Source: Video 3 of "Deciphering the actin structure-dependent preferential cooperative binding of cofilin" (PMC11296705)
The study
The authors use high-speed atomic force microscopy (HS-AFM) of purified proteins, with analysis of published actin structures, to ask how the helical structure of actin filaments relates to cofilin binding.

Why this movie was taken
It examines filaments in two nucleotide states, imaged fast, to measure the axial distance between neighbouring actin protomers along the same strand. Rabbit skeletal actin filaments lie gently immobilised on a DPPC/DPTAP (90/10 wt%) lipid membrane in buffer; no cofilin is listed. There is no fluorescent label: the image is surface topography, normally brighter where higher. Three columns: left and middle, F-ADP-actin (1 mM ADP, hexokinase, glucose); right, F-ADP.Pi-actin (1 mM ATP, 10 mM Pi). The top row appears to be the AFM height images and the bottom row the same fields after a Laplacian of Gaussian filter, used to bring out protomers. The clocks suggest 5 frames per s at left (0 to 5.8 s) and 10 frames per s in the middle and at right (0 to 2.9 s). Playback 5 frames per s. Scale bars 25 nm.

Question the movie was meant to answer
Does the spacing between neighbouring protomers vary over time, and does it differ between F-ADP-actin and F-ADP.Pi-actin?

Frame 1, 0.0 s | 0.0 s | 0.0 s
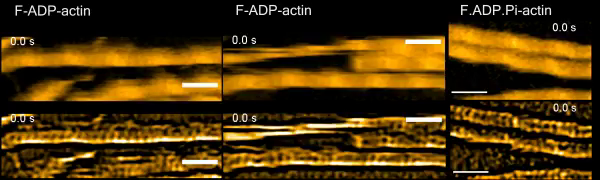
Each filament is a polymer of actin protomers wound as two strands around each other. From other structural work, neighbours along one strand sit about 5.5 nm apart axially, and the strands cross roughly every 36 nm. After a protomer joins the filament it hydrolyses ATP and later releases phosphate, so F-ADP.Pi-actin stands for younger filament and F-ADP-actin for aged filament, which cofilin generally prefers. With no cofilin listed, the experiment can ask whether thermal motion alone makes the spacing fluctuate, and whether bound phosphate restrains it.

At time zero the filaments in both states are assembled and lie along the membrane, several of them side by side. Filaments in both states carry higher patches at regular intervals, best explained by the helix turning its strands uppermost at the crossovers. On the straight F-ADP-actin filaments these lie about 30 nm apart, shorter than the usual half helix of 36.8 ± 4.3 nm measured by the same method elsewhere (PMC4337605). In the filtered images, rows of small repeated units, ladder-like along several filaments, probably mark individual protomers. They are clear in places and blurred in others, so some apparent irregularity may come from tip contact or filtering. In the middle field, one filament seems to begin at a blunt edge, possibly a filament end. One frame cannot show fluctuation, and no difference in spacing between the nucleotide states can be judged by eye.

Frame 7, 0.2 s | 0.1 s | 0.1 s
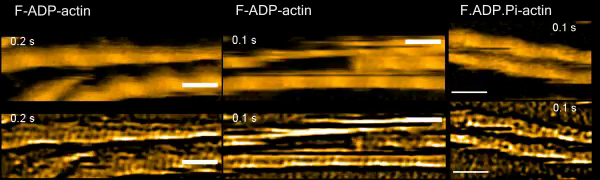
The filaments stay assembled but shift sideways on the membrane, so this interval shows movement of whole filaments more clearly than any change between protomers. In the left F-ADP-actin field, the main filament pivots: one end moves sideways by about 3 to 4 nm while the other stays put, and its lower neighbour moves the same way by 2 to 3 nm. Loose electrostatic attachment to a fluid bilayer would allow this, with thermal motion or pushing by the tip driving it. The F-ADP.Pi-actin pair moves sideways together by about 4 nm. The third filament goes the same way but at least 6 nm, almost out of view; membrane or scan drift probably explains the shared part, and some motion of its own the rest.

The F-ADP.Pi-actin pair keeps its raised patches, consistent with an intact helix. In the middle field the blunt edge stays put, supporting a filament end with no visible growth or loss in 0.1 s. Protomer rows have changed clarity in places, but broken scan lines cross the filaments, so these changes cannot yet be read as altered spacing or a nucleotide effect.

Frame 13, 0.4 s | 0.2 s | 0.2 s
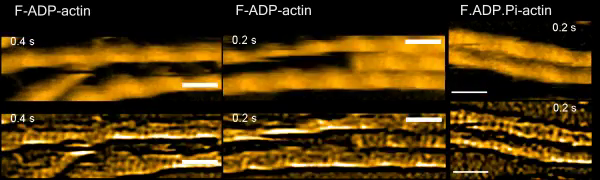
The filaments stay intact while jostling on the membrane, and this interval mostly shows how that movement affects what can be measured. In the middle F-ADP-actin field, the lower filament, cut by a dark scan line at 0.1 s, is now continuous and looks broader, with raised patches along its length. The upper filament, stepped before, now runs as a smoother slope. A polymer cannot swell and rejoin like this in 0.1 s, so the filaments probably shifted sideways while the tip was crossing them, and the patches are best read as helical crossovers now resolved. The blunt edge holds its place, so there is still no sign of growth or loss there.

With less disruption, ladder-like protomer rows emerge in the middle field and sharpen in the left one, while the F-ADP.Pi-actin pair changes little and keeps its rows. These are better frames for measuring spacing, but sharper rows do not show that protomers moved apart or together, and no nucleotide difference is evident by eye.

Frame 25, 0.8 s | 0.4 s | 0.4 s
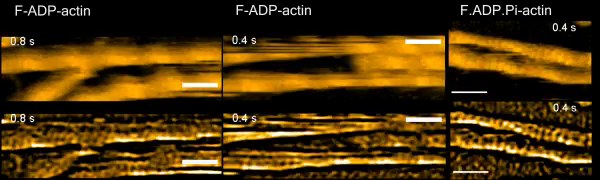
The F-ADP.Pi-actin filaments now move relative to each other. The dark groove between the pair deepens first toward one end (0.3 s), then toward the other (0.4 s), while the outer border of the pair shifts little. The drift I favoured earlier cannot explain this alone; local sideways motion of loosely held filaments, perhaps pushed by the tip, probably adds to it. Protomer rows persist along both filaments, so their lattice stays intact.

The F-ADP-actin filaments are jostled too. In the left field, the lower filament is reduced to streaks at 0.6 s and is broad again by 0.8 s, too quick and complete for depolymerisation and regrowth. The oblique filament now seems to touch the main one; with only actin listed, this is probably contact rather than a branch. In the middle field, scan streaks cut the upper filament and protomer rows blur, while the blunt edge stays put. These blurred rows are poor evidence for altered spacing or a nucleotide effect.

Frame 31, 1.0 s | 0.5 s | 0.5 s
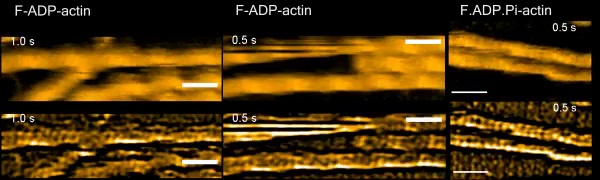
The filaments keep jostling reversibly while their lattices stay intact. The groove between the F-ADP.Pi-actin pair closes at 0.5 s toward the end where it was open at 0.4 s and deepens toward the other end, with the outer border little changed. Opening and closing within 0.1 to 0.2 s, and at different places along the pair, supports the earlier reading of loosely held neighbours moving relative to each other, whether by thermal motion or tip contact. Protomer rows remain traceable along both filaments.

In the middle F-ADP-actin field, the lower filament regains its breadth and raised patches, and its ladder of protomers reappears along much of its length, so the blur at 0.4 s was not lasting damage. Its upper neighbour is still cut by streaks. The blunt edge and the lower filament's crossovers have both crept a few nanometres lengthwise since 0.2 s, in the same direction. Motion they share points to scan or membrane drift, not to loss from the end. In the left field, the lower filament now reaches the field edge where bare membrane lay at 0.8 s, probably by sliding sideways, and the oblique filament keeps its contact. Recovered rows show that F-ADP-actin order persists, but not whether its spacing fluctuates more than with phosphate bound.

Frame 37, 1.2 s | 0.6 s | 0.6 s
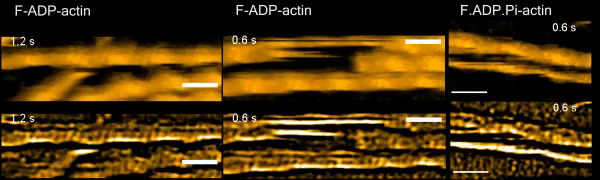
The F-ADP.Pi-actin pair separates along its whole visible length, most widely toward the end that had closed at 0.5 s. The lower filament thins to a streak, to roughly half its width at 0.7-scale contact being lost, while the outer border of the pair barely shifts. This second opening strengthens the case for loosely held neighbours moving sideways, by thermal motion or tip contact. The lower filament's protomer beads merge into one smooth line, so bound phosphate does not guarantee readable rows. Its mobility probably hides the lattice rather than disrupting it, as rows survive on stretches of its partner.

In the left F-ADP-actin field, a dark gap now parts the oblique filament from the main one, supporting transient contact over a branch. In the middle field, the upper filament broadens at one end but frays into streaks toward the blunt edge, so that edge could be a true end or the boundary between held and swinging segments. The lower filament keeps its crossovers and much of its ladder. No nucleotide difference in spacing can be judged by eye.

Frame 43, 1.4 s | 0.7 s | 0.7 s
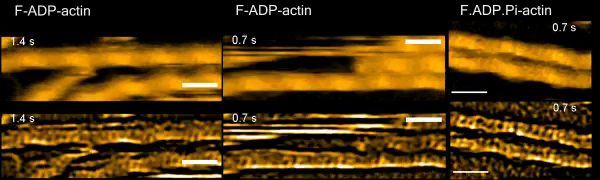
The F-ADP.Pi-actin filament that had thinned to a streak is whole again 0.1 s later, with its full breadth, its raised crossovers and a clear row of protomer beads. This supports the earlier reading that movement under the tip hid its lattice; disassembly and exact rebuilding would be implausible in that time. Both filaments of the pair now show some of their clearest rows so far, which makes this a good frame for measuring spacing. The clarity follows how still the filaments lie, so it does not show that phosphate stiffens them.

In the middle F-ADP-actin field, the upper filament's free-looking stretch loses the breadth it had at 0.6 s and breaks into streaks, probably swinging faster than the scan can follow, while the blunt edge stays fixed. Its lower neighbour straightens slightly but keeps its crossovers and ladder. In the left field, the oblique filament touches the main one again, as expected of reversible contact. No difference in spacing between the nucleotide states can be judged by eye.

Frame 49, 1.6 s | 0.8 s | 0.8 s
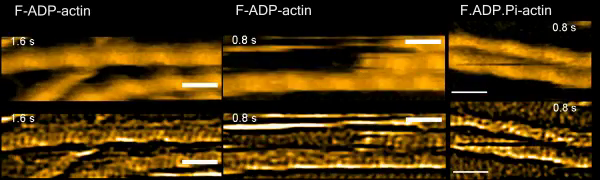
The F-ADP-actin stretch in the middle field swings more than 10 nm away from its lower neighbour, leaving only a thin streak across a wide gap. A dark slit now runs past the blunt edge and partly separates the segment behind it from that streak. This favours a true filament end beside a second, mobile filament, though a jump under the tip could mimic it. The segment shows raised crossovers and beads, while its edge is ragged but has barely moved, so subunit loss need not be invoked.

In the F-ADP.Pi-actin pair, the upper filament narrows toward one end, and a single dark scan line cuts the inner side of its partner there, splitting that stretch's row of beads. The lower filament otherwise keeps its breadth. Its clear rows at 0.7 s thus reflected a brief still moment.

The left F-ADP-actin filament keeps its crossovers and ladder, with the oblique filament barely touching it.

The filter also gives bead-like texture over apparently bare membrane, so protomer rows need regular repeats aligned with a filament. Spacing differences remain unresolved by eye.

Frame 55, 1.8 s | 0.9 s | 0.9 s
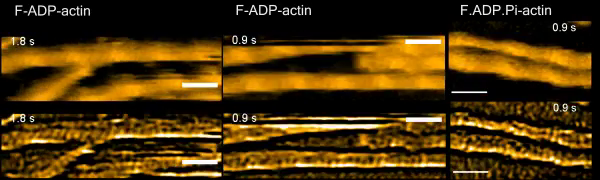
The mobile F-ADP-actin filament in the middle field swings back within 0.1 s. At its far end the thin streak becomes a broad filament again, with raised patches close to its lower neighbour, and it tapers toward the blunt edge. This recovery confirms that the streak was a displaced filament, not a depolymerised one. The slit past the blunt edge has closed, so the evidence for two separate filaments there is weaker than at 0.8 s, although the edge itself has not moved appreciably. The lower neighbour keeps its raised crossovers in the same places, so it has neither rolled nor slid lengthwise in this 0.1 s, and its ladder remains readable.

The F-ADP.Pi-actin pair is more settled: the dark cut through the lower filament is gone, a narrow groove runs between the two, and beads line both. The upper filament stays narrow at the end where it thinned, so that stretch is probably still displaced. In the left field, the oblique filament makes broad contact with the main one, while the lower filament becomes streaky. Readable rows still depend on stillness in both nucleotide states, so no spacing difference can be judged by eye.

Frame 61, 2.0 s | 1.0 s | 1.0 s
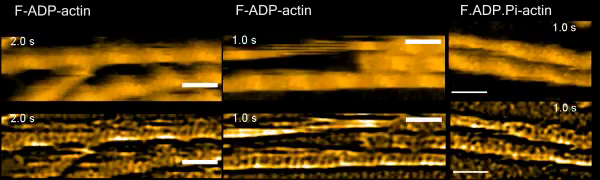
The F-ADP-actin filaments now give some of their sharpest rows so far, and each filament does so according to its own motion. In the middle field, the mobile filament swings away again: the gap reopens along its length and its stretch toward the blunt edge breaks into streaks. Its lower neighbour stays still and shows crisp, evenly repeated rungs along nearly its whole length. Phosphate is therefore not needed for a readable lattice. The blunt edge again holds its place.

In the left field, the lower filament, streaky at 1.8 s, is whole again with raised crossovers, and slanted rungs appear on the main filament. Its border now undulates gently, probably because the two strands turn from side by side to stacked along the helix. The oblique filament's contact narrows again.

The F-ADP.Pi-actin pair stays settled, with both filaments broad and beaded. This is a good moment for comparing spacing, but regular-looking rungs could still differ by fractions of a nanometre, which only measurement would reveal.

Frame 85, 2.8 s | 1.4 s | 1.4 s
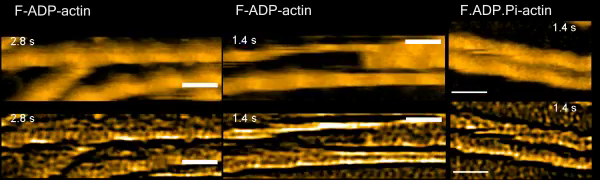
The F-ADP-actin filament that had been the steadiest in the middle field now moves too. Its rungs stay readable to about 1.3 s, but by 1.4 s it is narrower toward the blunt-edged segment, and smooth borders replace most of its ladder. Loss of breadth and rungs together within 0.1 s probably means it shifted sideways under the tip, not that its protomer spacing changed.

A thin slit between this filament and the blunt-edged segment appears by 1.2 s and widens by 1.4 s. The segment is therefore separate from its lower neighbour, while the mobile filament runs along its other side, which again favours a true filament end. The blunt edge has set back about 8 nm since 0.0 s, but the lower neighbour's crossovers have moved the same way by 6 to 7 nm. The filaments therefore creep lengthwise together, probably by drift, and no net gain or loss of protomers at the end is visible.

In the left field, the oblique filament frays at its contact, then touches the main one broadly again by 2.8 s. The F-ADP.Pi-actin pair shows streaks at 1.2 s, clear beads at 1.3 s and a shallower groove at 1.4 s. Spacing differences remain unresolved by eye.

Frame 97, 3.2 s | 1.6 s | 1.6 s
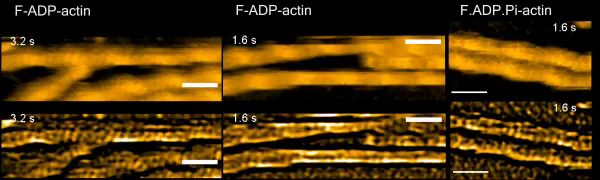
The mobile F-ADP-actin filament in the middle field swings back toward its lower neighbour, and its lattice becomes readable as it steadies. It is split into streaks at 1.5 s, but by 1.6 s it has regained its breadth, a raised crossover and rung-like repeats, and the gap beside it has narrowed to a wedge ending at the blunt edge. That edge keeps its place relative to the lower neighbour's crossovers, so a filament end remains likely, with no visible growth or loss.

The lower neighbour stays narrow beside the blunt-edged segment. Its outer border there becomes flat and abruptly stepped, as expected if it shifted between scan lines; this supports displacement rather than lost protomers.

The F-ADP.Pi-actin pair now lies close together, with one of its shallowest grooves so far, deepest toward one end. Both filaments keep their full breadth and carry crisp beads. Readable rows thus come with a pair that is close and still, as expected if sideways motion is what blurs the lattice. In the left field, slanted rungs sharpen on the main F-ADP-actin filament while the oblique one stays in contact. Both nucleotide states offer measurable rows here, but spacing differences remain unresolved by eye.

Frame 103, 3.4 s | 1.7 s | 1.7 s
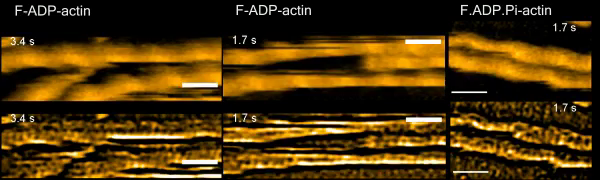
The filaments lose some of their stillness in both nucleotide states, and readable lattice goes with it. In the F-ADP.Pi-actin pair, the upper filament, often the steadier partner, now narrows toward one end; the groove beside it widens, and its beads give way to a smooth line. Beads persist farther along it and on its partner, so this is probably a local sideways shift, and bound phosphate does not hold the filament still.

In the middle F-ADP-actin field, the mobile filament narrows and frays again, trading its brief rungs for smooth lines. The lower neighbour keeps raised crossovers despite streaks along its border, and the blunt edge holds its place with no visible growth or loss.

In the left field, part of the main filament's beaded border becomes straight and smooth, while the lower filament breaks into streaks at one end. The oblique filament stays in contact. These losses within 0.1 to 0.2 s are better explained by motion under the tip than by altered protomer spacing.

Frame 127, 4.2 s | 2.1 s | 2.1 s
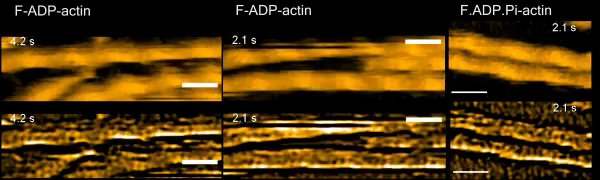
The F-ADP-actin filaments in the middle field go through a brief still phase, and their lattice returns with it. The mobile filament, frayed through 1.8 s, is whole by 1.9 s with raised crossovers and a ladder of rungs. It largely holds to 2.0 s, then splits into streaks at 2.1 s. The lattice thus reappears intact after each excursion, as expected if only the filament's position changes.

While it is still, dark slits flank the tip of the blunt-edged segment on both sides. This supports a third filament ending between two neighbours, and the end shows no visible growth or loss. The lower neighbour keeps its crossovers and looks broader by 2.1 s, probably after settling sideways.

In the F-ADP.Pi-actin pair, the groove widens and frays toward one end at 1.9 s, then narrows, with beads on both filaments by 2.1 s. In the left field, the oblique filament's contact thins again by 4.2 s. Both states offer measurable moments, but a spacing difference is still not visible by eye.

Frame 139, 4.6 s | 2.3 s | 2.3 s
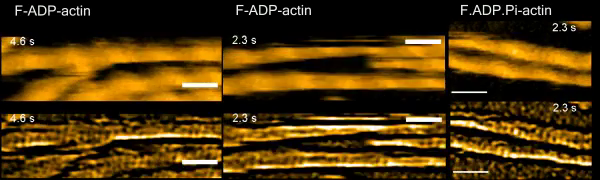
The three F-ADP-actin filaments in the middle field now come apart as separate strands, which is the clearest support so far for a filament ending between two neighbours. The mobile filament is whole with raised crossovers at 2.2 s, then narrows at 2.3 s as the gap beside it widens. The blunt-edged segment, until now the held one, also thins and is split by a fine line, with dark slits on both sides. It probably shifted sideways under the tip. Its end tapers and lies about 4 nm farther back than at 2.2 s. Loss of a protomer or two could do this, but the thinning in the same scan makes displacement of the tip of the filament the likelier cause. The lower neighbour keeps its crossovers in the same places, so this setback, unlike the earlier creep, is not shared.

In the left field, the oblique filament detaches at 4.4 s and broadly touches the main one again by 4.6 s, further evidence for reversible contact.

The F-ADP.Pi-actin pair frays at 2.2 s. At 2.3 s the upper filament shows some of its crispest rungs over most of its length, though smooth at one end, while the lower one shows mainly a smooth border. One filament suits measurement, but differences in spacing are still not visible by eye.

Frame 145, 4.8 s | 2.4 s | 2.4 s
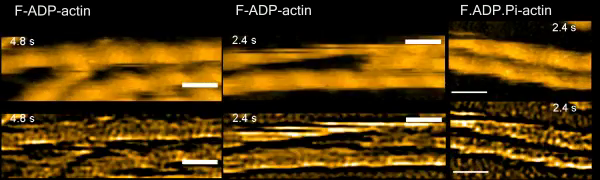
The three F-ADP-actin filaments in the middle field close up within 0.1 s of their widest separation. The slits flanking the blunt-edged segment largely disappear, and the segment regains breadth and merges with both neighbours. This confirms that its thinning at 2.3 s was displacement, not loss of a strand. Its end is ragged, but most of it has come forward again by several nanometres to where it lay at 2.2 s, so the setback at 2.3 s was also displacement; regrowth with little free actin is less likely. Beyond that end the mobile filament frays into streaks, probably because that stretch lacks a close neighbour to limit its swing. The lower neighbour keeps its crossovers.

In the left field, the main F-ADP-actin filament loses the smooth border it had at 4.6 s and shows rungs with regular crossovers over its stretch beyond the oblique contact, though they have been stronger before. In the F-ADP.Pi-actin pair, the lower filament regains breadth while its border turns stepped and the beads become coarser. Readability rises in one field as it falls in another, so it follows motion, and spacing differences still need measurement.

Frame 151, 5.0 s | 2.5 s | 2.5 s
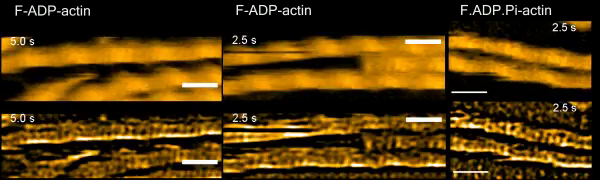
The oblique F-ADP-actin filament in the left field lets go of the main one completely. A continuous dark gap now runs between them, and the oblique filament tapers to a thin streak that stops short of its former contact. The main filament keeps its evenly spaced crossovers and ladder through the separation, with an unbroken border where they had touched. A branch or strong crosslink should not release and re-form this readily, so weak, reversible contact remains the best reading. The streak could be a free end or a stretch swinging under the tip.

In the middle field, the ragged filament end is a sharp, square edge again at the same axial point, which supports motion over subunit loss. The mobile filament beyond it regains breadth and crossovers despite a streak, and crisp rungs return on the segment and lower neighbour.

The F-ADP.Pi-actin filaments narrow and their groove deepens, yet rungs stay distinct on both. All three fields now offer measurable rows, but no spacing difference is evident by eye.

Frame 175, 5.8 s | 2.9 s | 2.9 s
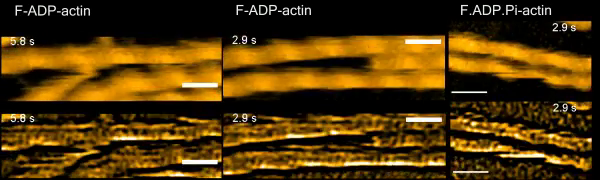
The oblique F-ADP-actin filament in the left field returns to the main one and rejoins it. The gap is open to 5.2 s, nearly bridged at 5.4 s, closed by broad contact at 5.6 s, and slightly parted again at 5.8 s. Release and re-contact within a second again fit weak association. The main filament narrows at 5.2 s, then regains its breadth and rungs.

In the middle field, the mobile filament is broad to 2.7 s, narrows at 2.8 s and is whole at 2.9 s. The lower neighbour carries a bulge on its outer border at 2.7 s that is gone a scan later, perhaps a loosely stuck particle or a fragment dragged by the tip. The blunt end lies about 4 nm farther back at 2.9 s than at 2.7 s, while the neighbour's crossovers stay in place. Loss of one or two protomers is possible, but the similar setback at 2.3 s reversed at once, so a brief displacement or tip disturbance is likelier.

The F-ADP.Pi-actin pair shows crisp rungs at 2.6 to 2.7 s, then one filament partly thins by 2.9 s. Lattices in both states thus survive repeated motion. Whether spacing fluctuates, or differs with phosphate, needs measured peak positions from the still moments.

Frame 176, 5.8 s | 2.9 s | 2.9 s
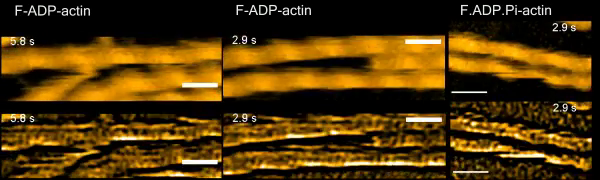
The filaments show no change here: the clocks still read 5.8 s and 2.9 s and every filament is exactly where it was, so this is the last scan held on screen, not a new moment. Stillness here therefore says nothing about stiffness or steadier attachment in either nucleotide state. It also cannot settle whether the blunt F-ADP-actin end in the middle field lost a protomer or two or was disturbed by the tip, because the last setback rests on a single scan.

F-ADP-actin and F-ADP.Pi-actin filaments both stay assembled for seconds without cofilin while shifting on the membrane, and their protomer rows become readable again after each disturbance. In the middle field the F-ADP-actin rungs move lengthwise by the same 10 nm as the crossovers over the whole movie, so the protomers and the helix travel as one lattice and the rungs are real structure, not filter texture. Small changes in axial spacing could still be present within those rows, with or without phosphate, but only peak-to-peak measurements with a known error could show them.

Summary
Actin protomers form two-stranded helical filaments, here held loosely on a charged lipid membrane. F-ADP.Pi-actin represents younger filament, and F-ADP-actin filament that has released phosphate. Without cofilin, both kinds stayed assembled throughout, 5.8 s at left and 2.9 s in the other fields. They moved sideways, probably through thermal motion and tip contact. Their protomer rows blurred during movement and returned when they steadied, so the lattice survived.

The F-ADP.Pi-actin pair parted along its length at 0.6 s, with one filament thinned to a streak, and was whole at 0.7 s. In the middle F-ADP-actin field, a mobile filament repeatedly frayed and recovered, while its lower neighbour showed crisp rungs at 1.0 s. Three separate filaments were resolved there at 2.3 s. In the left field, an oblique F-ADP-actin filament detached at 4.4 s, touched again, detached at 5.0 s and rejoined by 5.6 s. The middle field's filaments also crept about 10 nm lengthwise together, most likely scan or membrane drift. The blunt end moved with them, so its gradual setback is not loss of protomers.

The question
The movie answers this for the average lattice but not for single intervals. On the straight F-ADP-actin filaments the rungs repeat at about 4.9 and 5.9 nm, the two helical repeats expected of actin, which gives about 5.3 nm between neighbours along a strand. This average was the same in both F-ADP-actin fields and in the first and second halves of each sequence. Individual rung-to-rung distances scatter by 1.0 to 1.4 nm in both states, but the filtered texture of bare membrane scatters by 1.3 to 1.6 nm. From this video, that scatter cannot be called real fluctuation.

In the F-ADP.Pi-actin field the repeats are about 5.1 and 6.1 nm, or 5.6 nm between neighbours, some 4% longer. The crossovers are farther apart too, by about 7%. This may be only a calibration or scan-angle difference between two fields, and one F-ADP.Pi-actin field cannot decide. Cryo-EM finds a rise of 28.1 Å with ADP and 27.8 Å with ADP.Pi, only about 1% apart and in the opposite direction (PMC9646526). Thermal fluctuation, perhaps smaller with phosphate bound, remains plausible but unproven here. Peak-to-peak distances from raw data in many filaments, with measurement error estimated on a rigid lattice, are needed.

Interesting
1. The blunt F-ADP-actin end does not measurably shorten. Relative to its neighbour's crossovers it stays within about 2 nm in most scans. It set back a further 4 nm or so at 2.3 s, which reversed in the next scan, and again by 2.9 s. A free ADP-actin barbed end with little monomer loses about 5.8 subunits per second in flow (PMC3181223), or roughly 45 nm over this movie, which would be obvious. This may therefore be a pointed end, or a barbed end stabilised by its neighbours, the membrane or free actin. Label polarity, then vary monomer and add capping protein.

2. The half helices are short. Crossovers lie about 30 nm apart with ADP and 32 nm with ADP.Pi, against 36.8 ± 4.3 nm for control filaments on lipid (PMC4337605). The ratio of crossover distance to protomer spacing is about 5.7, compared with 6.5 for a usual half helix, and does not depend on the scale bar. These bare filaments thus look slightly overtwisted. Confidence is moderate, with few filaments. Count protomers per half helix in many filaments while varying membrane charge, since cofilin itself shortens the half helix.

3. The oblique F-ADP-actin filament releases and rejoins its neighbour. Reversible contact is fairly certain; attraction is not, since membrane confinement could keep them close. Measure contact lifetimes while varying salt, magnesium and lipid charge.

4. The middle field's mobile filament swings most beyond the blunt end, where it lacks a close neighbour. Neighbours may restrain one another, which could bias comparisons between nucleotide states. Confidence is moderate, because attachment may differ locally. Compare isolated and paired filaments in both states at matched lipid charge and force.

